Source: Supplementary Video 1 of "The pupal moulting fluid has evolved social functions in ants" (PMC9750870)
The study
The authors ask whether and how ant pupae, usually regarded as passive, interact with other colony members. Their main species is the clonal raider ant Ooceraea biroi, whose brood develops in synchronized cohorts, so that young larvae of one cohort are present together with late pupae of the previous one. They compare pupae kept in social isolation with pupae kept with adults.

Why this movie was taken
It shows the normal colony setting, for comparison with isolated pupae. A group of O. biroi adults, pupae and young larvae is filmed in colour; no dye, paint or other treatment is mentioned for this movie. The first frame is a wider view of the group and the last is a closer view; whether this is a cut or a zoom, and whether it is the same group, is not stated. Blue arrows were added by the authors to point out example adults. No clock or scale bar is visible in these two frames, and playback speed is not stated. Many frames in the file are repeats.

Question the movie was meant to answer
How do adults behave around the pupae in an intact colony, and where are they in relation to them?

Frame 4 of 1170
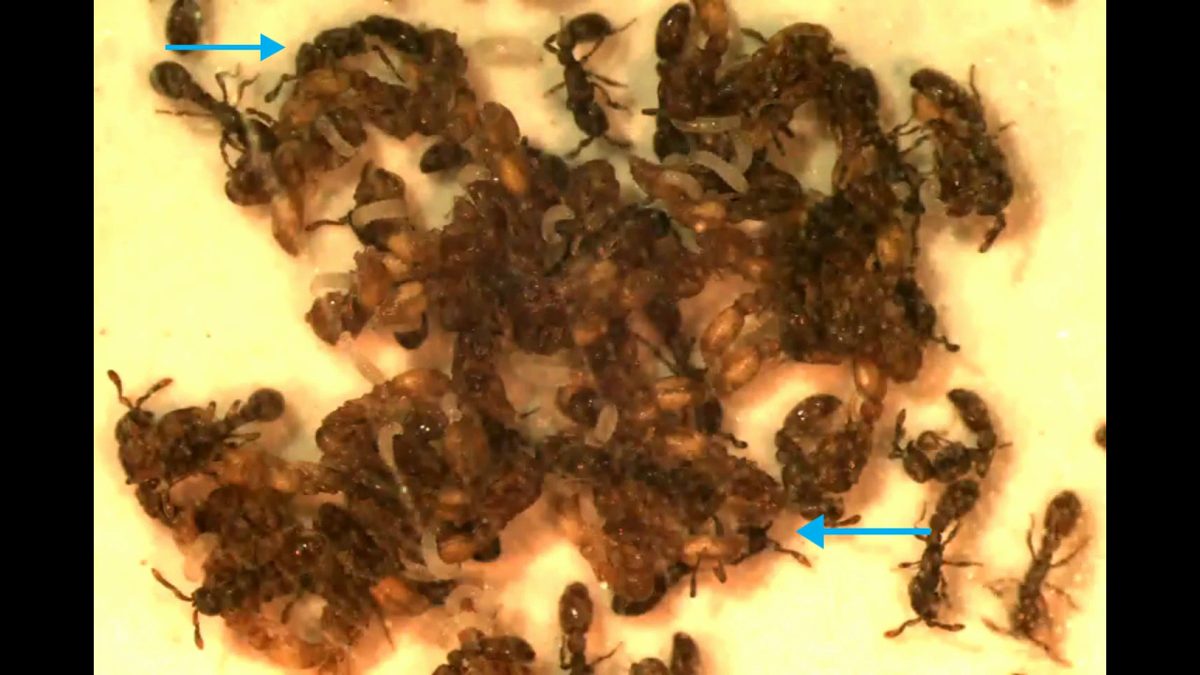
This colony has three interdependent parts: adults that tend, pupae that are rebuilding themselves, and growing larvae. *Ooceraea biroi* has no queen; workers reproduce clonally in synchronized cycles, so one cohort's young larvae overlap with the previous cohort's late pupae. The pupae are naked, without cocoons, so adults can reach their cuticle directly. Pupae do not eat or walk, yet remain metabolically active as they replace larval tissues and build adult cuticle. Comparing isolated with attended pupae will test whether they depend on adult care, and whether they give anything back.

At this moment the colony is clustered around its brood. The pupae lie in dense, touching piles, and many are tan to brown, with the segmented gaster already visible, as expected when the cuticle is tanning late in development. Pale, slender, curved larvae lie on and between them, probably placed there by workers. Most of the darker adults stand on or curl around these piles, including the two indicated, while only a few are on open floor. Such close contact would allow grooming, guarding or feeding at the pupal surface, but a single frame cannot distinguish these, and the tanned pupae blend with adults in the densest clumps.

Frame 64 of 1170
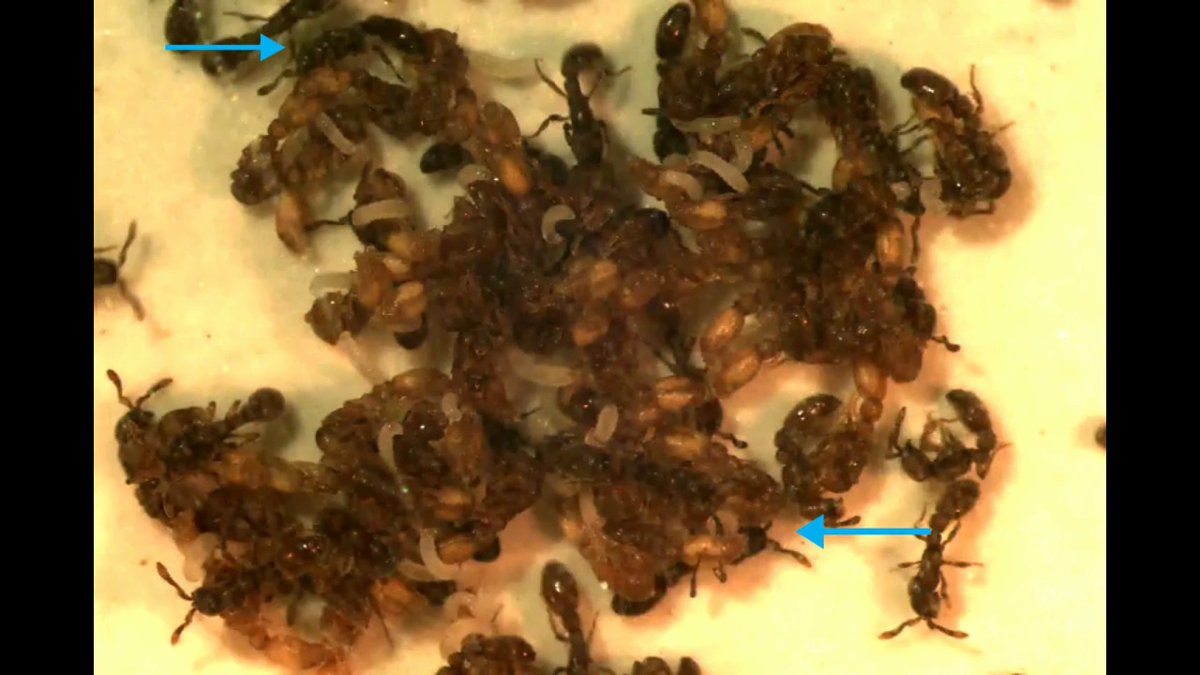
The colony is dividing its adults between a stable group settled on the brood and a few workers moving around its edge. Both indicated adults stay against their piles, and most pupae and larvae keep their places, so the close association is sustained rather than a passing encounter. At the upper left, one worker with its head at a pupa soon leaves it, brings its head to the indicated adult on the same pile, then walks past along the outer side of that adult. Another worker beside the central cluster moves its head end into it. Meanwhile an adult on the open floor walks out of view, and another comes in from the opposite side, antennae first.

Brief contacts like these probably let workers sample cuticular and brood chemicals with their antennae, while settled adults have longer access to the pupal surface. Licking or feeding cannot be resolved here. The slight darkening is shifting illumination, not pupal tanning.

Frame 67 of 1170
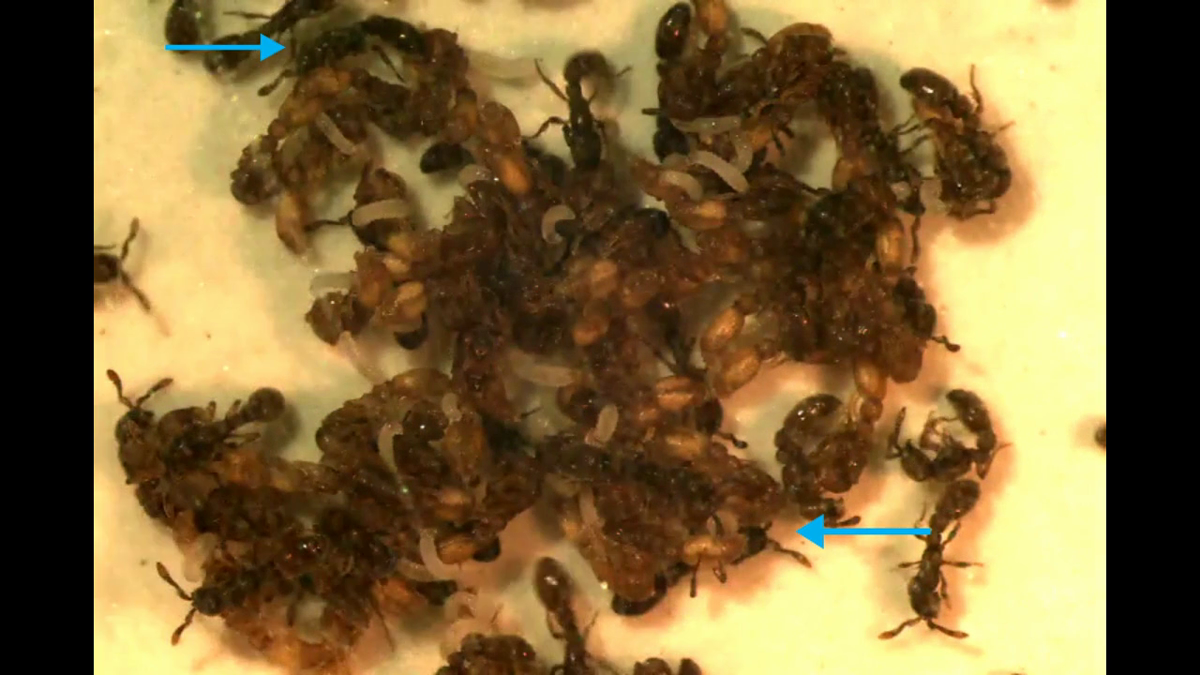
The colony remains in its settled state: the adults on the brood, including both indicated ones, stay in contact with the piles, and the pupae and larvae keep their places. Over so few frames, this shows only that no worker is rearranging the brood at this moment. The larvae lying against pupae do not visibly shift either, so their contact persists without any clear movement by the larvae or handling by adults.

The small movements come from adults at the edge of the group. The worker entering from the open floor has barely advanced but changes the position of its antennae, probably sampling odours or the substrate before approaching. Another, beside the lower brood pile, swings its gaster slightly, a postural adjustment rather than a departure. Adults settled on pupae could still be licking or feeding with their mouthparts, because the densest contacts hide these fine movements; stillness here does not mean that care has stopped.

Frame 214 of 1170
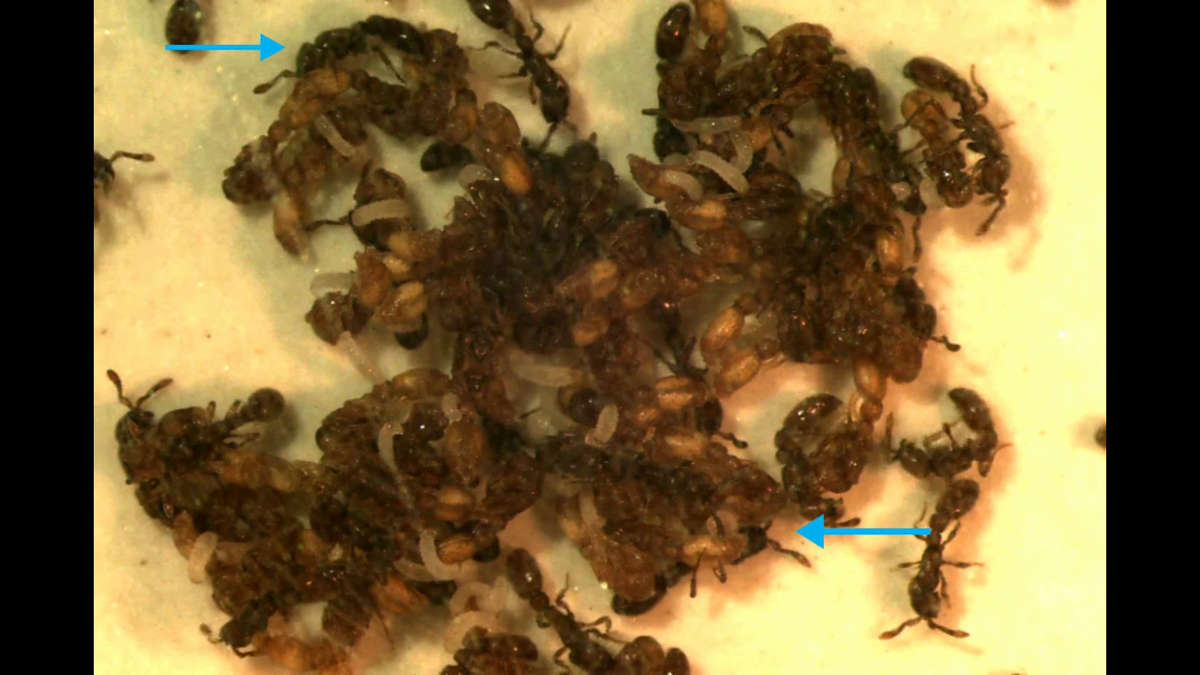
The colony's core stays fixed while individual workers join and leave it, so brood contact is kept up by turnover at the edge as well as by settled adults. The worker beside the central cluster pushes in among the pupae early in the interval and stays with its rear end at the margin. A small curved larva there is gradually hidden beneath adults; nothing shows it being carried off. The worker that had left the upper-left pupa meanwhile continues along the back of that pile, past the indicated adult, and comes out above the central cluster. There it lowers its antennae to the margin, where the antenna of a settled adult is already raised. One mobile worker thus passes from pile to pile, probably drawn by brood or nestmate odour.

At the upper right, an adult that had been wrapped over a pupa shifts alongside it, leaving much of the pupa's body exposed. It keeps contact, perhaps moving to another part of the cuticle to groom or lick, though its mouthparts are not resolved. The worker on the left floor advances briefly and then withdraws. Both indicated adults remain on their piles.

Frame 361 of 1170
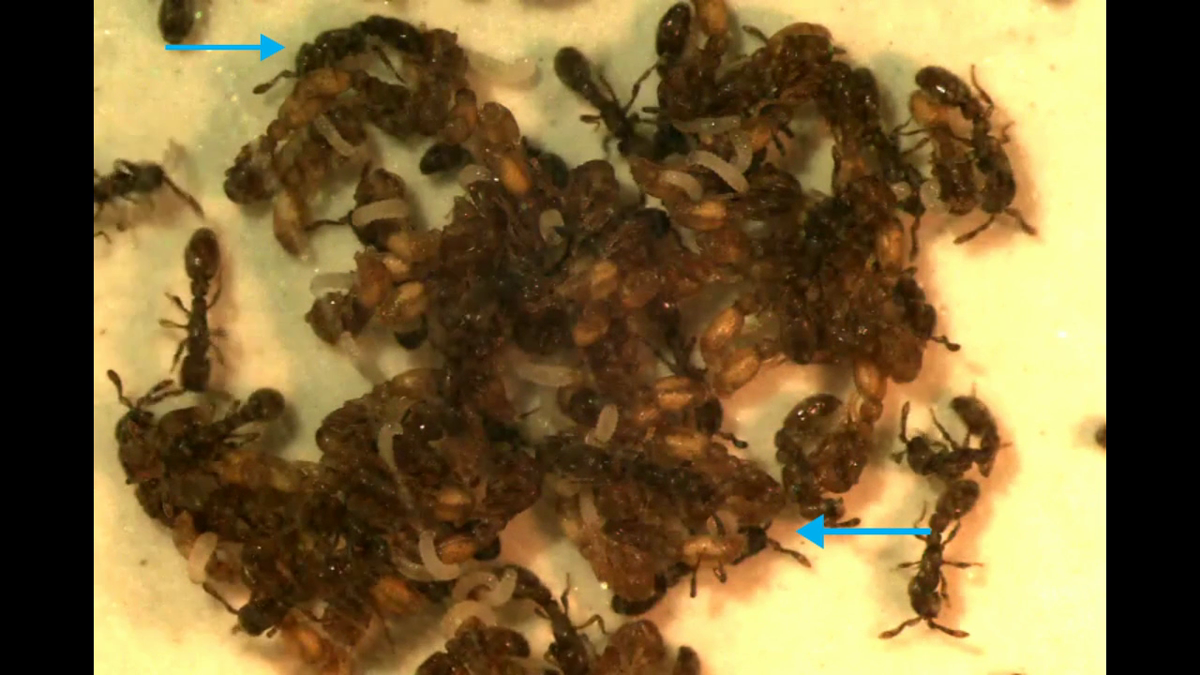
The colony is redistributing its mobile workers while the brood piles stay in place. Adults thin out over the central cluster, exposing pupae and a small curved larva in the same spot and posture as the one covered earlier, which supports concealment by adults rather than removal. The worker that reached this cluster from above turns to the upper-right pile and puts its head among the brood there, so the same worker has now visited three neighbouring piles in succession.

Later, another worker enters beside the upper-left pile, crosses the bare floor quickly, then stops with its antennae on the waist of an adult on the lower-left pile. By the end it is working toward that adult's head, and the adult has extended an antenna to it. This probably allows recognition through cuticular hydrocarbons; food exchange is not resolved. The hesitant worker at the left edge advances again behind it, perhaps responding to the passing nestmate.

Both indicated adults remain on their piles, as do most pupae. A larva beside the upper-left pile, briefly crossed by the passing worker, is clear again in its old place: it was neither moved nor newly delivered.

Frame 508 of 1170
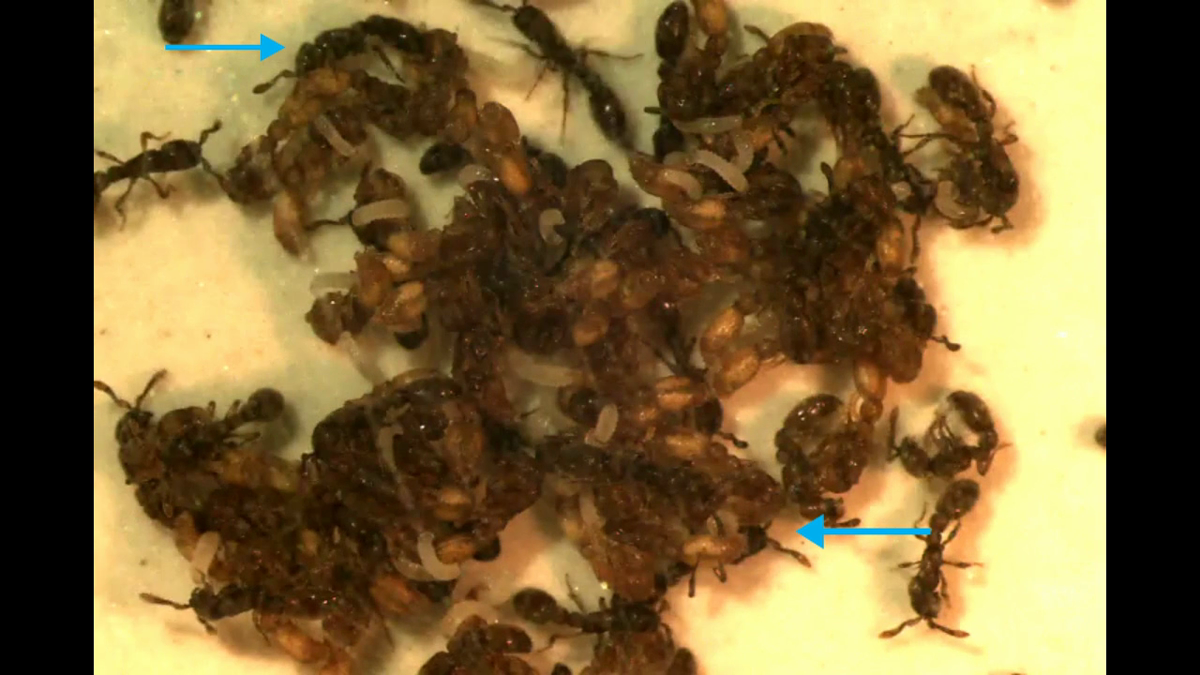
The colony's mobile workers keep up a cycle of brief contact, departure and replacement around brood that largely stays put. The worker meeting a nestmate at the lower-left pile moves along to its head, where their antennae meet, then walks on past it and leaves, favouring brief antennal recognition over prolonged food exchange. The worker advancing from the left edge stops at the upper-left pile and reaches an antenna to a pupa. It then draws the other antenna in against a foreleg while the first stays near or on the pupa. It was probably cleaning one antenna at a time, which in ants helps maintain odour sensitivity.

Between the central and upper-right piles, the worker that has been touring the piles pushes in among the pupae until only its gaster shows. Near the end, within a few frames, a worker stands outside on the floor facing away from the pile. It is probably the same ant, though the turn is too quick to resolve. On the isolated upper-right pupa, the adult changes its hold again, with a larva now more exposed beside it. Near the bottom, a worker swings its gaster aside; the larvae beside it stay where they were and only lose contrast as the dark body behind them moves. Both indicated adults remain on their piles.

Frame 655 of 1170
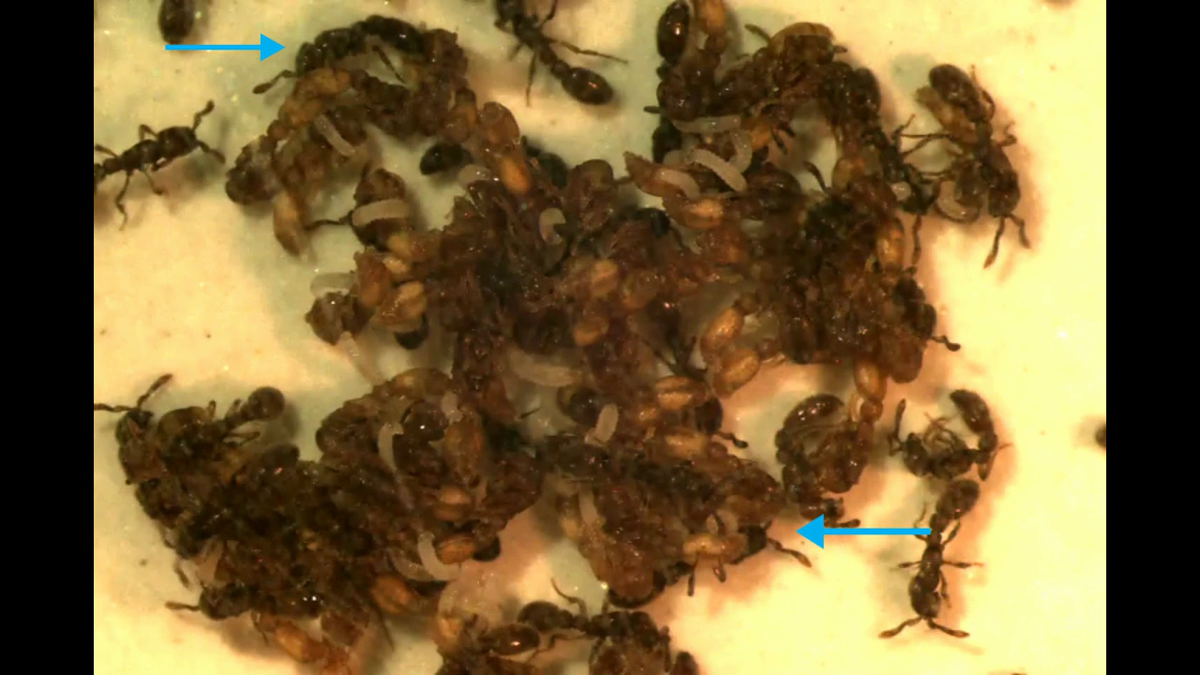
The colony's settled workers are now shifting over the brood themselves, changing which pupae are covered while most of the brood stays put. Along the two lower-left piles, an adult on the inner pile first reaches its head across the gap, then climbs over. Its body bridges the two piles and its gaster crosses last, leaving the top of the inner pile barer and adding cover to the paler pupae on the outer one. If such crossings repeat, care would be spread among pupae rather than fixed to one nurse per pupa.

On the isolated upper-right pupa, the adult keeps its body in contact but extends its antennae over the floor, perhaps monitoring its surroundings. The left-edge worker again draws in one antenna, this time the one nearer the pile, then extends it, supporting antennal cleaning. The worker near the top bends and pivots on bare floor, possibly also grooming itself.

Near the bottom, the curled larvae stay visible for most of the interval. Then an adult moves in among the brood there and a tan pupa comes to lie against them, hiding one larva. Here brood does change position, but whether the adult's mandibles moved it is not resolved. Central larvae and both indicated adults hold their places.

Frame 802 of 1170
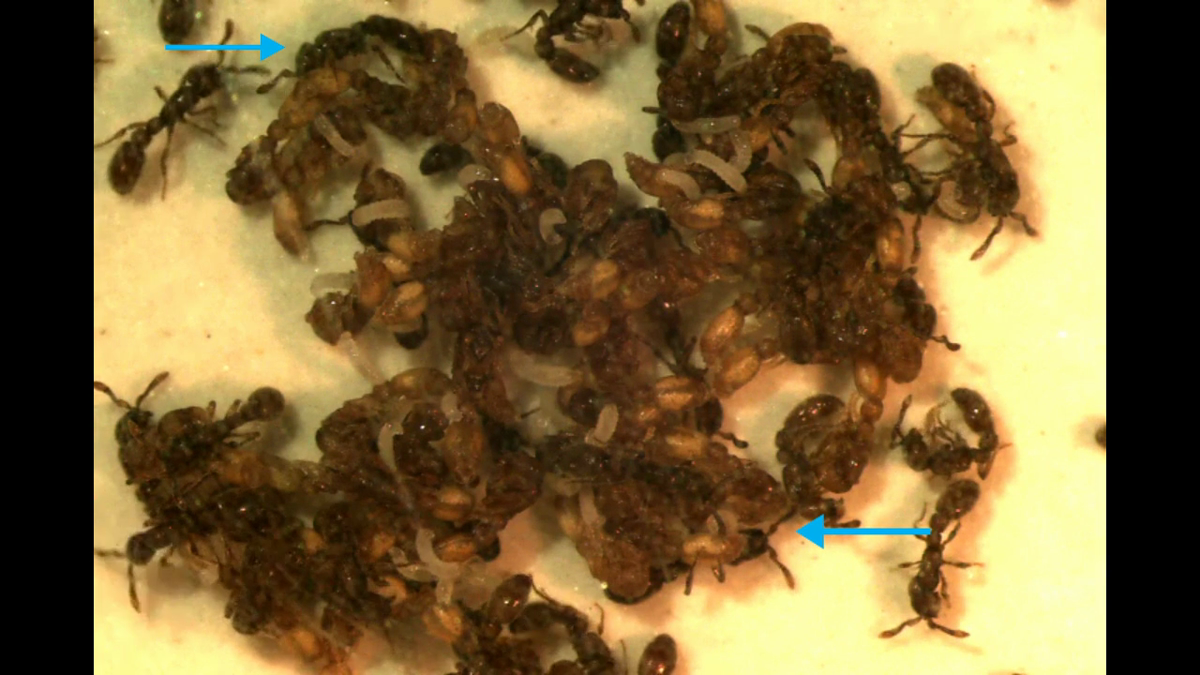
The colony's mobile workers alternate grooming themselves with sampling the group, while the settled adults hold most of the brood in place. The left-edge worker folds its head and draws one antenna in with a foreleg for a long bout, the other held toward the nearest pile. It extends both, then quickly turns and walks along the pile, bringing an antenna close to the indicated adult. This order fits cleaning the odour sensors before using them. The worker near the top swings round to face the upper-right pile, then gradually curls its gaster forward while its legs rub together, probably cleaning them. Not every adult off the brood is on the move: of two beside the marked lower-right pile, one keeps its place and posture while the other stays curled, moving only its limbs, antennae and head.

On the outer lower-left pile, adults continue to shift: tan pupae become visible along its upper side, and a worker comes to face outward at its left margin, perhaps the one that had crossed over. At the bottom, adults rearrange over their brood, and one gaster now projects onto the floor. Access to particular pupae thus keeps changing locally, though licking or feeding remains unresolved. The central brood and both indicated adults stay put.

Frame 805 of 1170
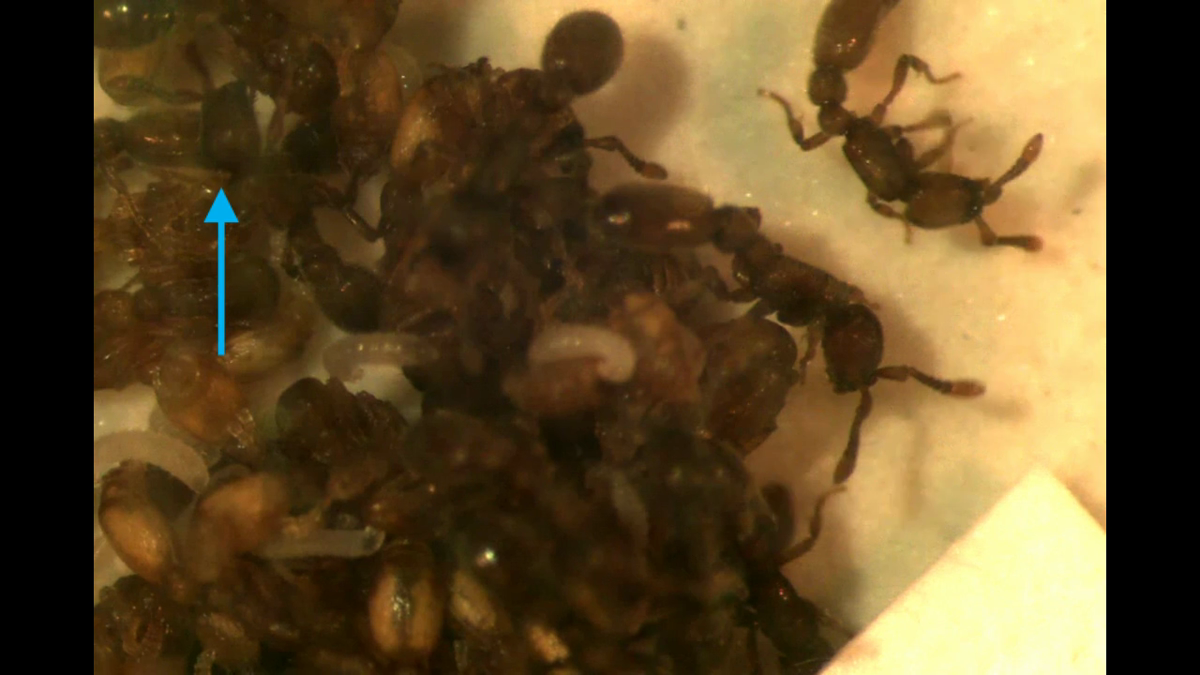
The movie cuts to a closer view of a group in the same state, adults mixed with pupae and larvae, so the sudden change is not ant behaviour and individuals cannot be followed across it. The arrow now picks out an adult deep among the brood, with its head against neighbouring bodies, where its mouthparts could reach pupal cuticle.

At the edge, a worker straddles the pile with its head and clubbed antennae turned outward, while another stands on bare floor with antennae spread. Vision can contribute little here, since even the larger intercaste workers of *O. biroi* have only vestigial eyes (PMC9627708), so these antennae are their main sense for finding brood and nestmates.

One curved larva lies directly over a brownish pupa, and others lie against pupae. Insects make moulting fluid late in pupal life; if any reached the surface here, both larvae and adults would be well placed to drink it. That is a guess: no droplet or feeding is resolved, and nothing visibly moves after the cut.

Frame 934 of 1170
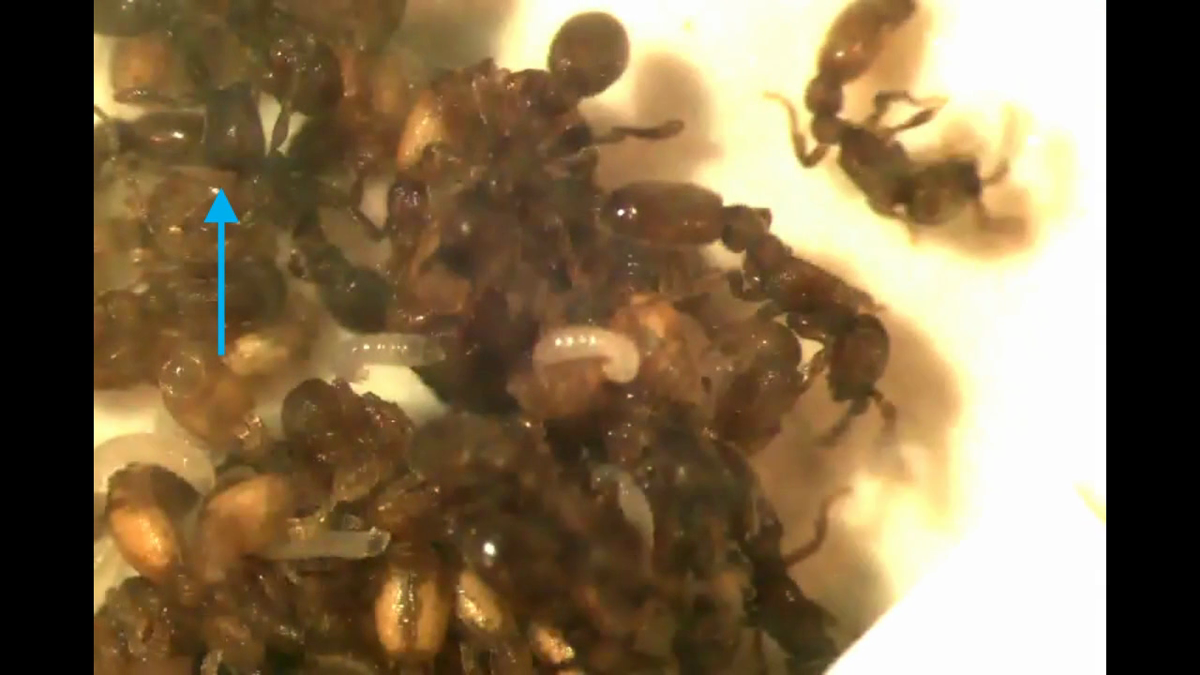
The adults at the rim are sampling their surroundings and probably grooming, while the brood and the adults among it stay in place. The worker straddling the edge of the pile sweeps its clubbed antennae upward, then down again, and finally draws them in below its head without stepping off the pupae. In an eyeless ant, this active scanning brings fresh odour and touch cues to the antennae. An antenna projecting from the pile nearby also rises and falls, so at least one adult seated on the brood is sensing outward too.

The worker on bare floor keeps its body in place while its legs fold together and shift against one another, probably grooming; later it draws its antennae closer and turns its head.

The indicated adult keeps its head among the brood. The central larva stays curled over its pupa, making contact sustained, but no mouthpart movement or fluid shows whether it is feeding. Pupae look paler only because the light brightened.

